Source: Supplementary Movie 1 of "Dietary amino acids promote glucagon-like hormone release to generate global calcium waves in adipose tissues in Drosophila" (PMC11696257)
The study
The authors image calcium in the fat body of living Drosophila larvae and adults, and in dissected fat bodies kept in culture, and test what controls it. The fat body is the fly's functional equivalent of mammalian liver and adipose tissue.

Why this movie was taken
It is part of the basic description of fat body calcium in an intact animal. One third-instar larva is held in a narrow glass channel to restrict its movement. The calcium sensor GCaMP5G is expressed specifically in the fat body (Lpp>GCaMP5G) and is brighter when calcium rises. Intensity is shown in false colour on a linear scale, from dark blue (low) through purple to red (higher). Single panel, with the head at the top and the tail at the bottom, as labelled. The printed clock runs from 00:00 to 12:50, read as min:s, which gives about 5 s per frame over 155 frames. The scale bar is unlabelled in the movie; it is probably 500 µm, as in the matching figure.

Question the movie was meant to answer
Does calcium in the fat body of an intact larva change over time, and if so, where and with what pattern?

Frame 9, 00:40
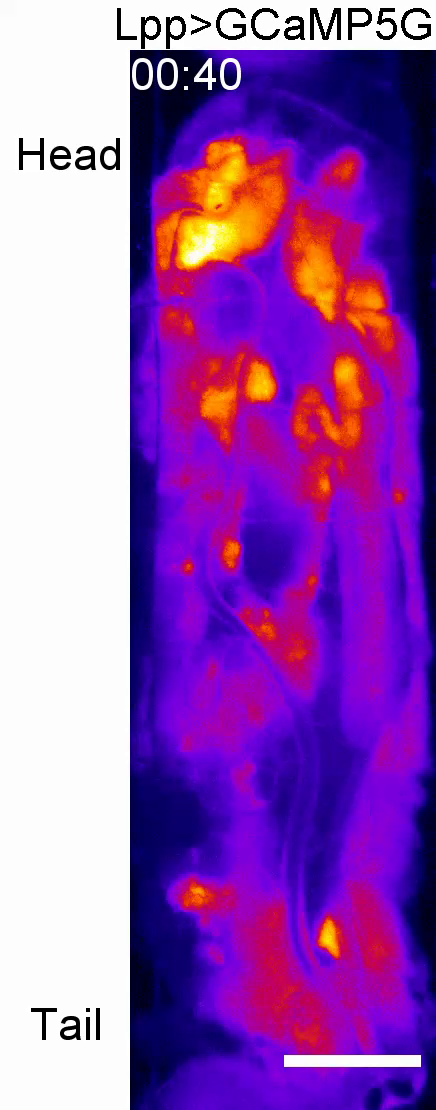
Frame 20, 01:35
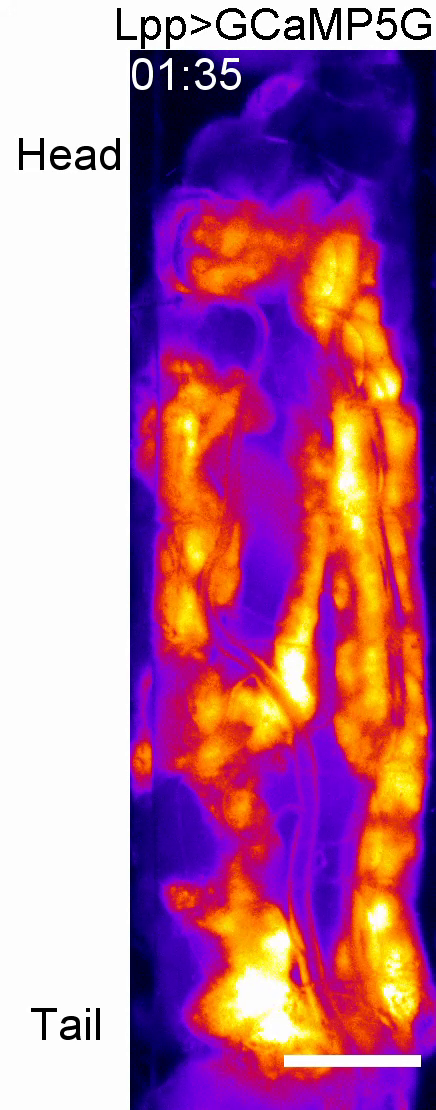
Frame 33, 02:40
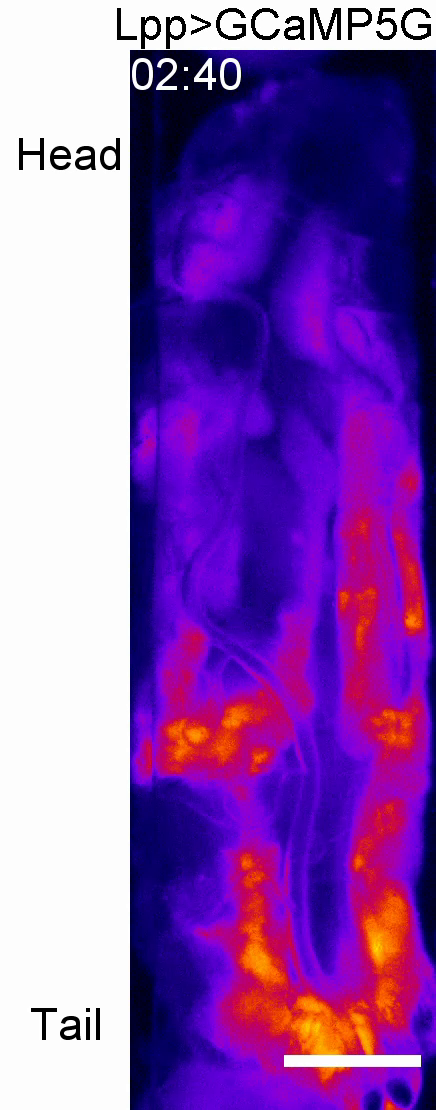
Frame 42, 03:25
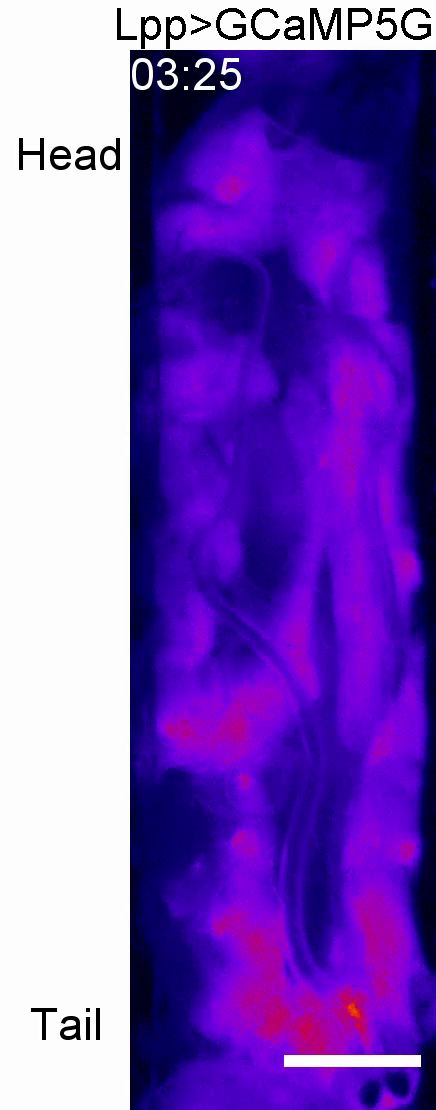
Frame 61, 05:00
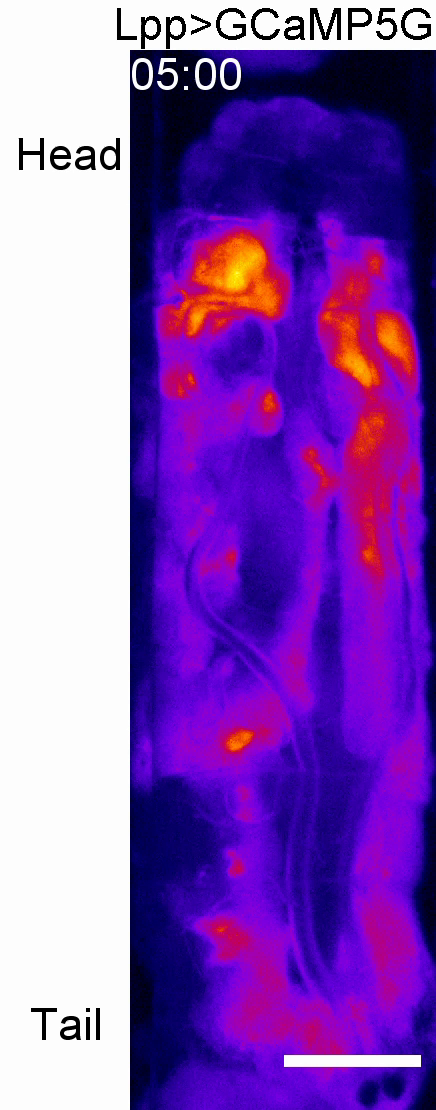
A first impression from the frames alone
A small tail site fires near the onset of anterior activity in all three waves, long before the rest of the tail. Seen: a few cells at the front edge of the same tail lobe brighten at about 00:15-00:20, 04:10-04:20 and 08:40. Each time anterior fat is just becoming active (00:15, 04:10, 08:20-08:45). The broad tail lobes ignite only later (about 01:00, 06:00 and 10:10), and most fat between is low. Inference: some tail cells sense a body-wide cue almost as early as the head does, so the later head-to-tail order may reflect local thresholds or a slow build-up as well as arrival time. The site repeats about every four minutes, close to the wave interval. Tissue shifts, especially near 08:40, mean the identity of the individual cells is unproven.

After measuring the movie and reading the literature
Early-firing spot in larval tail fat
In one fly larva, a few fat cells at the front of a tail lobe brightened before the rest of the tail in three of three body-long calcium waves, but they were also active through most of the quiet time between waves, so they look more like one of the local hot spots the authors already describe than a second starting point tied to the head.

The tests that would decide this finding could not be run: there is no calcium-independent channel to follow single cells, no hormone or receptor readout, and only three waves. The measurement that could be made, whether the spot is active only at wave onset, came out against the claim.

The fat body of a Drosophila larva shows calcium waves that sweep from head to tail, which the authors attribute to pulses of AKH carried by the hemolymph. The first reader noticed a spot at the front of one tail lobe that lights up before the rest of the tail, close to the start of anterior activity.

The spot is real. It rises at frames 4, 50-51 and 105, and the bulk tail follows at about frames 9-10, 65 and 121, so it leads in 3 of 3 waves by roughly 30, 70-75 and 80 s. The first two events lie within about one fat-cell width of each other. The third falls during a tail shift where registration fails, and involves a larger, more medial patch.

The link to the head is loose. Spot and head start together in 1 of 3 waves; in the other two the spot comes about 30 s before clear head activation. It is active in 52 of 65 quiet frames, including 10 of 12 after the head fell silent. Other isolated posterior cells are early as well.

Other larvae give a mixed answer. In the Movie 6 control, a group next to a dark round body leads the first other tail cells by about 75 s in one of two waves, but rises before the head while the previous tail wave is still fading. In the Movie 9 control, 0 of 3 usable waves show such a site, judged from a coarser plot.

The best reading, by inference, is the paper's own second category: local calcium events in cells near their AKH threshold. The paper says these occur in vivo from multiple pacemakers and draws one in posterior fat. It calls them random and does not report a preferred tail location; its kymograph averages across the body width, which would dilute this spot.

The more interesting reading is that sensitive cells detect the first hormone before the main pulse. Bead flow at about 250 µm/s, against a wave at about 40 µm/s, makes this possible, and uneven sensitivity is a known explanation for wave origins in liver. Nothing here shows it. What remains new is small: one area re-firing in two registrable waves of one larva.

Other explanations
1) Body-wide early cue: a low AKH level reaches the tail within seconds and the most sensitive cells fire; about 17%. For: same-frame onset with the head in 1 of 3 waves; two tail sites on opposite sides rise together at frames 50-53; bead flow about 250 µm/s against a wave of about 40 µm/s. Against: the site precedes clear head activation in 2 of 3 waves, and in the Movie 6 wave too; 0 of 3 Movie 9 control waves.
2) Residual activity from the previous wave's tail phase; about 10%. For: bulk tail reached zero at frame 101, four frames before the wave 3 flare; in Movie 6 the tail was still decaying when the site rose. Against: wave 2 follows a quiet gap at frames 41-49.
3) Movement or focus as the whole account; about 5%. Tail shifts of up to tens of pixels at frames 101-106 make wave 3 unreliable, but at frames 51-56 the site rises nearly twofold while the bulk tail stays at 0-0.3%.
4) Damaged or mechanically stimulated cells; about 3%. The paper describes damaged cells as persistently bright ex vivo; this site returns to baseline, but local mechanical stimulation was not tested.

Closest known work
Nearest, opened: PMC11696257 (source). Same: local AKH-dependent calcium events alongside global waves in vivo. Different: it calls them random and reports no recurring tail location or lead time. What is left as new is only the recurrence at one small area in 2 of 2 registrable waves and the 30-80 s lead over the bulk tail in 3 of 3 waves of one larva. PMC6180170 (mouse liver lobules, opened in passages): spatial differences in cell signalling capacity set where calcium waves start under a common hormone, even against blood flow; different organ and scale. PMC11213180 (preprint of the source; search result only, not opened). Three searches returned no report of a recurring early posterior site in larval fat; coverage is limited to openly licensed titles and abstracts.

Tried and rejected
Translation registration of the whole movie to frame 48: rejected for frames 10-12, 70-79, 101-106, 113-118 and others, where correlation fell to about 0.2-0.4. Fixed-box paratracheal trace: contaminated by moving bright lobes, used only in quiet frames. Four-minute site rhythm: rejected because of repeated flares at frames 105-118 and activity after 144. Statistical test of onset locking: not run, no useful power with three waves. Single-cell onsets with a calcium-independent reference: cannot be run, Movie 1 has no second channel. Checks returned no output and were replaced by checks. The control panel in a check was cropped wrongly and ignored. The first draft called the Movie 6 tail tip at frame 60 the opposite side; it is the same side, corrected here.

